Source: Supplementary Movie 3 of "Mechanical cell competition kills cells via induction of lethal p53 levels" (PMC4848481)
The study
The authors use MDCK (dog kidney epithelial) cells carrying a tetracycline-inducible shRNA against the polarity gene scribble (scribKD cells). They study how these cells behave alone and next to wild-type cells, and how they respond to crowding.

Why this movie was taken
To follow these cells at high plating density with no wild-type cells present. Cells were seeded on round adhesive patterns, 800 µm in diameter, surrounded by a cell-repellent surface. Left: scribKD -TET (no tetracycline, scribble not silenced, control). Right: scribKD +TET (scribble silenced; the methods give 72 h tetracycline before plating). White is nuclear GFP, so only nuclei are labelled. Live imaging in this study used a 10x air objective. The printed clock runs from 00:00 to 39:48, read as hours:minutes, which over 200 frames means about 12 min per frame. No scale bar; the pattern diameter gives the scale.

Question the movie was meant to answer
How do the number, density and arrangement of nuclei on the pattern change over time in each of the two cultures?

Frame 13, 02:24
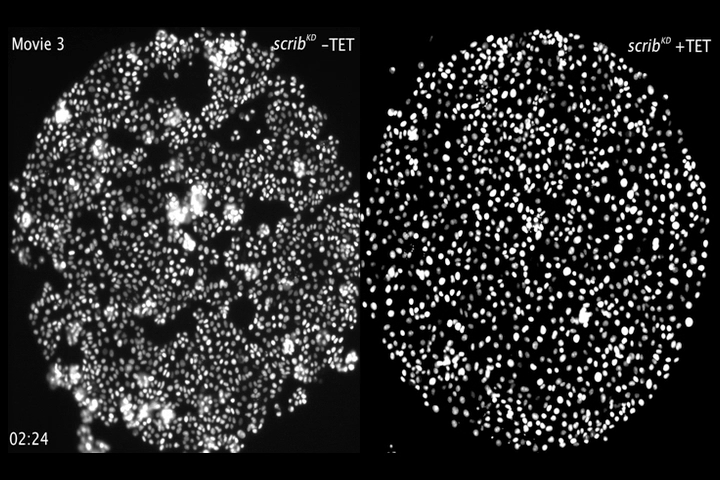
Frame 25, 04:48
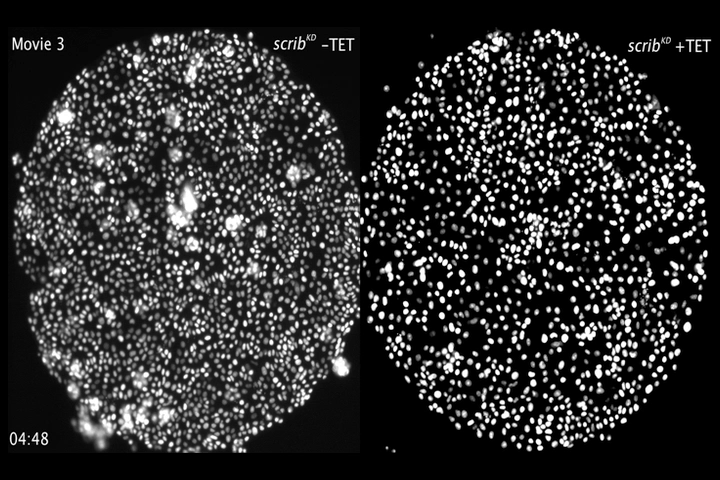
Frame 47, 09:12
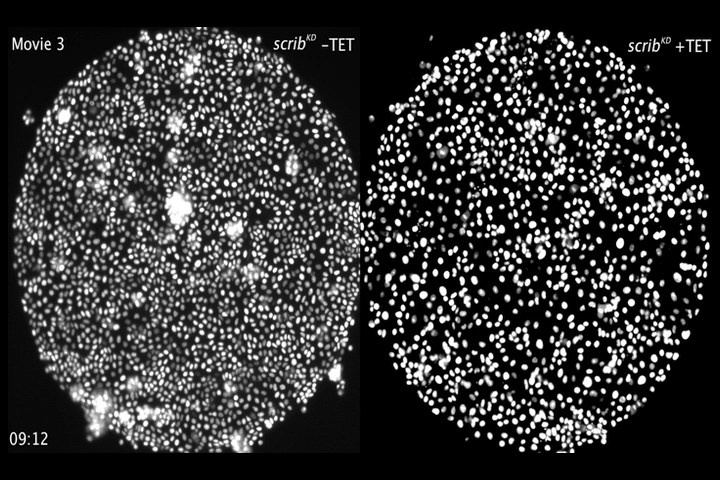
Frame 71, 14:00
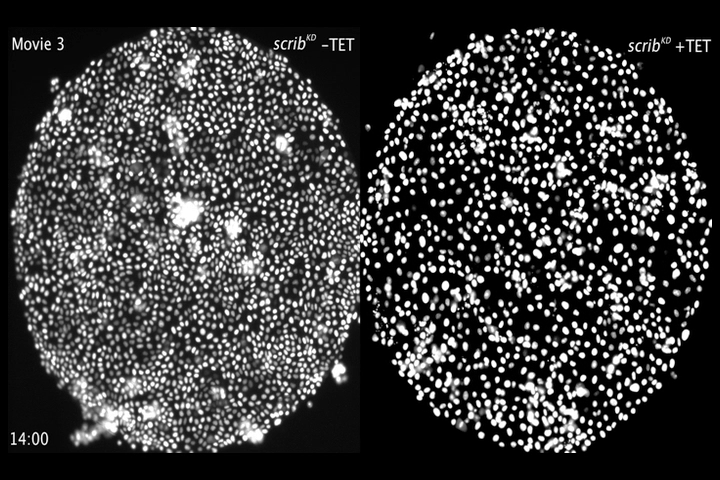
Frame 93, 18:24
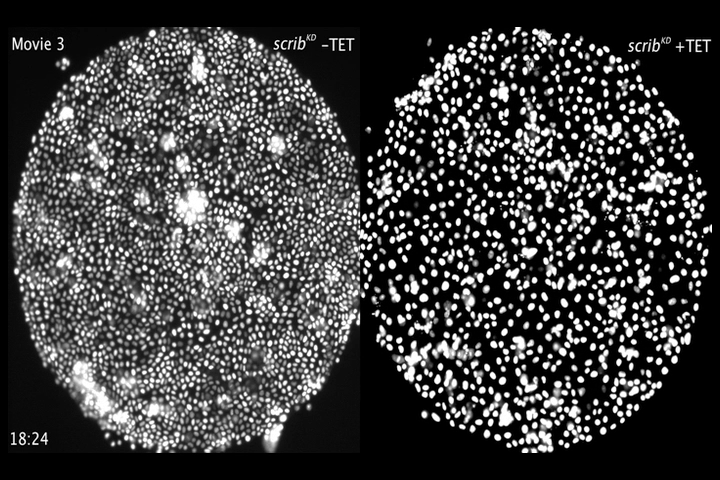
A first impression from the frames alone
Domes may form where the sheet sealed last. Seen: at 02:12–02:24 the main remaining gaps lie right of the central pile, near the top, in the upper left and below centre. From 20:24 several domes rise in roughly the same places: beside the central pile, upper left, above the pile, lower central and right of centre. This overlap is judged by eye, and there were many gaps, so chance is a serious alternative. Inference: tissue over the last-covered substrate may have had least time to build matrix and basal adhesion, so fluid peels it first. Closure history would then set where the epithelium fails mechanically hours later.

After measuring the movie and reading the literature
Domes do not start where gaps closed last
In one disc of dog kidney cells, only two of nine fluid-blister-like domes began on a spot touching a late-closing gap, where about three would be expected by chance, so the idea that domes form where the sheet sealed last is not supported here.

Two tests the idea needs could not be run: adhesion or matrix was not imaged, and there is only one disc. The test that could be run came out against it.

The idea was attractive. If an epithelial sheet closes its last holes late, cells there have had least time to stick down, so fluid pumped beneath should lift them first. Both ingredients are present. At the start about a quarter of the control disc is bare; holes shrink to 8% by 02:24 and are gone by 04:48. From about 21 h, dark, bright-rimmed, out-of-focus patches appear, grow, merge and sometimes collapse. They are best read as MDCK domes, though only nuclei are labelled.

The maps do not match. Two of nine dome onsets touch late-closing ground; chance predicts about three. Onsets overlap frame-13 gaps less than rotated and mirrored copies do (1.8% against 7.1%, p for excess 0.82), also without the one hand-placed site. Ground closing at or after frame 15 was later domed over in 20% of its area, against 30% disc-wide. Tracing tissue backwards with approximate optical flow leaves the answer negative. Some measurements lean the other way: at 60 micrometres there is a small excess of late closure, p 0.36; two onsets lie 15-17 micrometres from a frame-13 gap; and six of 18 late-gap pieces ended up mostly under a dome, about what domes covering 30% of the disc would give.

The method sees planted effects: four or more of nine onsets exactly on gaps were detected in at least 96% of trials, four with jitter in 64%, but two or three in only 32-60%. A strong rule is therefore excluded for this disc; a weak bias is not.

One covariate stood out afterwards. Onset sites had about 8% more nuclei per area during the preceding hours. It was found among several predictors, was not significant just before doming (frame 100, p 0.10), and has no second disc, so it is a lead, not a result.

The paper uses the movie for cell density. Figure 1k shows this disc with domes at 30 h, uncommented; no supplementary legend treats the patterned discs. The three other movies sampled show no comparable disc. The nearest published result fixes dome position by patterned weak adhesion. By the first reader's own criterion, overlap no greater than with rotated maps, the proposal fails here.

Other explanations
1. Late closure weakens adhesion (proposed): for, three larger late gaps lie under grown domes and a slight non-significant excess at 60 um; against, 7 of 9 onsets have no late gap and every rotation test is negative. Required tests that cannot be run: adhesion or matrix staining, more discs. About 4% as a strong rule.
2. Domes start in sheet that was already more crowded: for, mean nuclear density over frames 25-100, piles masked, 45.6 vs 42.0 per 10,000 um2 (z 2.9; 0 of 239 rotations as high, p 0.013 at a finer kernel); eight automatic sites alone p 0.004, leave-one-out p at most 0.009. Against: chosen after looking at several predictors, correlated frames and rotations, about 8% effect, weak at frame 70 (p 0.08) and absent at frame 100 (p 0.10), and one onset at the 12th-47th percentile. About 20%.
3. Bright piles set the sites: no (distance p 0.62, brightness p 0.80). About 5%.
4. Tissue flow hid a match: flow-corrected test also negative, but flow is approximate: warped-frame correlation 0.91-0.97 and the pile's brightest point jumps, differing from the advected point by about 18 px. About 5%.
5. Focus or drift artefact: unlikely; patches are bounded, grow, merge and collapse beside sharp nuclei, drift about 3 px.

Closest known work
Nearest: PMC10329037 (opened, passages): MDCK sheets delaminate spontaneously after 24-48 h from low-fibronectin motifs into fluid-filled domes. Same: adhesion fixes dome site, similar timing. Differs: adhesion is patterned, not set by closure history.
PMC10690596 (opened, passages): spontaneous domes at high confluence from apico-basal fluid transport.
PMC6398478 (opened, passages): MDCK monolayers detach from alginate tubes after confluence through contractility and curvature.
In eight searches I found no test of closure order against dome position. What is left as new is only a negative result for one disc.

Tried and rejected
Union, early and onset footprints; six gap frames plus closure time; four radii; five gap thresholds; rotations with reflections, and independent same-radius placement; flow back-tracing; removal of the hand-placed site. Other predictors: pile distance and brightness, frame-1 brightness (p 0.15), tissue speed (p 0.76), mean brightness (p 0.19), nuclear density. The first density map undercounted saturated piles and was redone with piles masked. My first draft said no radius gave any excess; at 60 um there is a small non-significant one, now stated.

